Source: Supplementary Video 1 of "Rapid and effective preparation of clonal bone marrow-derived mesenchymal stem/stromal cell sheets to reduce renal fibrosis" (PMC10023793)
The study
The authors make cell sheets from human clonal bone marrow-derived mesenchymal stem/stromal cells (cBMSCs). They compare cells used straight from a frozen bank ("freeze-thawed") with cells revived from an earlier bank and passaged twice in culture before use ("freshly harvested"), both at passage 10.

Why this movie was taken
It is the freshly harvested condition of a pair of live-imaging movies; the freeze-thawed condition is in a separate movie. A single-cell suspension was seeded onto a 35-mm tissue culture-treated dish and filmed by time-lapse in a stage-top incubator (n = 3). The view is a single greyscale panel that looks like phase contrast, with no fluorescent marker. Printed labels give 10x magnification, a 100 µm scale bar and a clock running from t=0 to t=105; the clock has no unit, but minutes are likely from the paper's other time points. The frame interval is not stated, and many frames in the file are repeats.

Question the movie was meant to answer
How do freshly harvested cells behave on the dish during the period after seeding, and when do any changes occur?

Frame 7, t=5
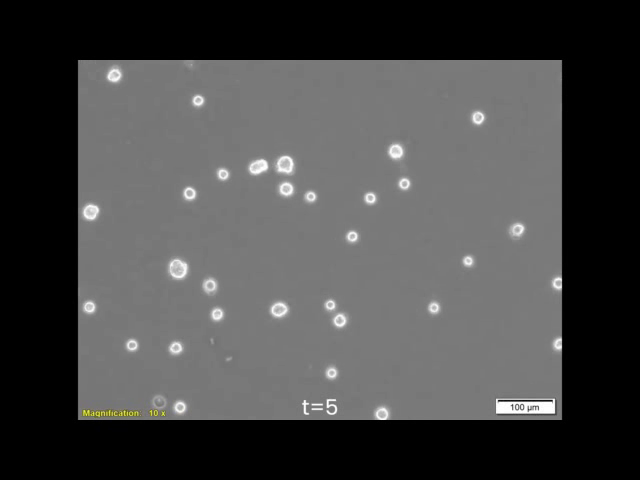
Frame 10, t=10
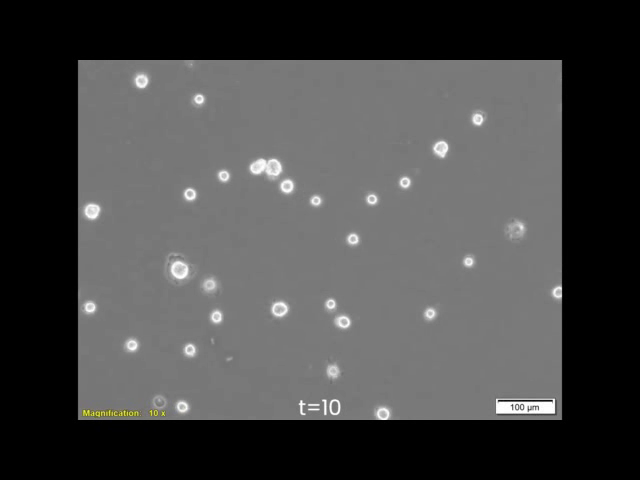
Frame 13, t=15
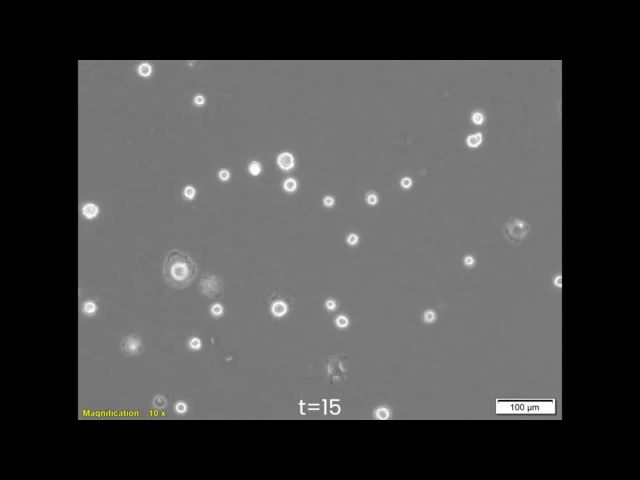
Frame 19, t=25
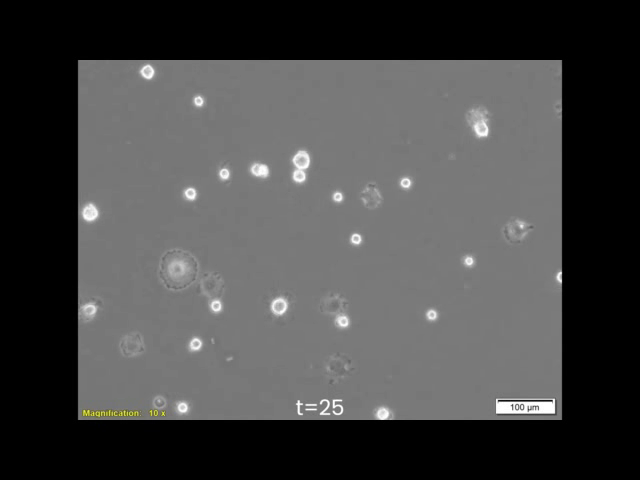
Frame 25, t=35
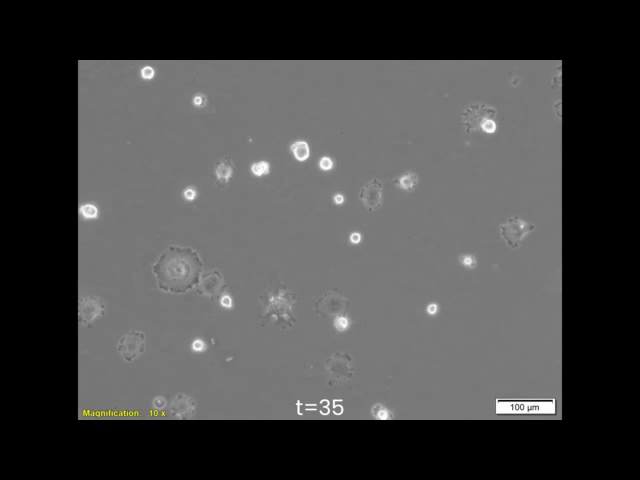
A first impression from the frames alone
A rolling cell is captured by another cell and stays with it, still round, while its partner flattens. Seen: a round cell without a lamella travels some 240 µm, comes to rest beside a stationary round cell by about t=15, and stays at that cell's edge to t=105. By t=25 the partner has opened into a sheet, while the captured cell remains tall and bright and shifts only slightly along the margin. The earlier notes treat the rolling but not the arrest at contact. Inference: cell-cell adhesion (perhaps N-cadherin, or matrix carried on the surface) can hold a cell that the plastic does not. If so, aggregation could precede spreading and affect how evenly a sheet is seeded. Contact may also have hastened the partner's spreading, but one case cannot show this. Arrest could also be coincidence, because medium flow was fading by then.

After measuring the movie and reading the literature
Rolling cell stops beside another; capture not shown
One loose round stem cell drifts about a quarter of a millimetre, comes to rest touching another cell and stays there still round, but four loose cells that met no spread cell slowed over the same minutes and also stayed round, so the movie does not show that contact caught it.

No test that could separate a bond between cells from chance rest on the dish can be run on this material: there is no end-of-film flow, adhesion block or z-view, and one movie per condition.

What is seen is real. One round cell travels about 245 um net, meets a stationary round cell and stays at its edge, bright and round, to the end while the partner flattens. Each image is shown three times and the clock lags on the first copy. Contact is first seen at t=25, not t=15, and the partner flattens by t=30.

Whether the partner caught it cannot be told. All four other tracked rollers slowed over the same minutes without a spread cell stopping them, and the rider's mean step after contact was no smaller than theirs. Its last step toward the partner resembles that of one free cell. Of four contacts that could be followed, this one held and three came apart, including a round cell beside a spread cell. A fifth began only in the last two images. All seven tracked cells that moved more than 20 um early were still round at the end, against three of 20 that moved less (threshold chosen afterwards). In Fig. S2 the fresh cells level off near 70-77% adhered, so a lasting round minority is expected. The partner's flattening at t=30 is mid-range for the dish, giving no sign that contact hastened it.

Two measurements go against this ordinary reading. The rider slowed most sharply at contact, the lowest ratio of five rollers (chance one in five). From t=40 it jittered least of ten round objects at all three thresholds (chance one in ten). They suggest it may be held by something, but not whether by the cell or by the dish.

The freeze-thawed movie is no control, since its cells hardly roll.

The paper's six figures and both supplements and the passages read do not describe the event. Stem cells holding to an existing cell layer are known (PMC6211543), as is fluid moving cells before attachment (PMC6237340). What is left is one anecdote. I commit to an ordinary collision in fading flow by a non-attaching cell, about 65%; capture about 25%; weak hold on the plastic about 10%. Mechanism is untested.

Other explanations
A. True capture and retention by cell-cell adhesion, about 25%. For: arrest coincides with contact within one 5-min interval; 80 min of association; sharpest slowing of five rollers and lowest jitter of ten under all three thresholds; a small round cell drifts 47 um net after t=40 up to a spread cell and is beside it in the last two images. Against: 1 of 4 followed contacts held; bare-plastic rollers stop too; no force tests the bond. The molecule (N-cadherin or carried matrix) is untested.
B. The rider is weakly held by the plastic and only lies beside the sheet, about 10%. For: it keeps its place while the partner extends up and left. Against: it never spreads; without z this cannot be separated from A.
C. Contact hastened the partner's spreading: not supported; it spreads at t=30 in a range of t=15-70. A similar close pair in this movie does not keep one cell round: the second cell spreads at about t=50.
D. Artefact: repeats only shift the clock; the track is continuous from t=15. An identity swap at t=5-10 (54 px) is unlikely and would not affect the contact.

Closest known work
Nearest opened: PMC6211543 (passages): adipose-derived stem cells seeded on confluent chondrocytes are attached to them at 4 h after washing, more so with PKC activation. Same: fresh stem cells hold to other cells. Differs: another cell type as partner, a prepared layer, no rolling.
PMC6237340 (passages): fluid flow, convection and vessel movement redistribute cells before attachment. Same: loose cells moved after seeding. Differs: density maps, no single collisions.
Abstracts only: PMC7983807 (secondary flow in a 35-mm dish); PMC6310885 (spreading time course of fibroblasts).
What is left as new: only a single anecdote of one MSC rolling to rest against another. Six limited searches showed no such report in titles or abstracts.

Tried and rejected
Excess arrest at contact: not shown; the slowing is lowest of five but four rollers slow without capture. Turn to the partner as sign of a tether: not accepted; one free cell makes a similar step, and a pointed corner on the rider at t=20 is a single image. Contact always holds: rejected, three of four came apart. Contact keeps the rider round: rejected as the only cause, 7 of 7 far-moving cells stay round, though two of the seven others touched another cell at some time. Contact speeds spreading: not supported. Jitter repeated at three thresholds: the rider stays lowest, a result against my reading. My earlier draft counted 3 of 21 slow-moving cells; one left at the edge, so 3 of 20. A track starting at (266,168) jumped out of a doublet at t=0-5; only its later part is used.

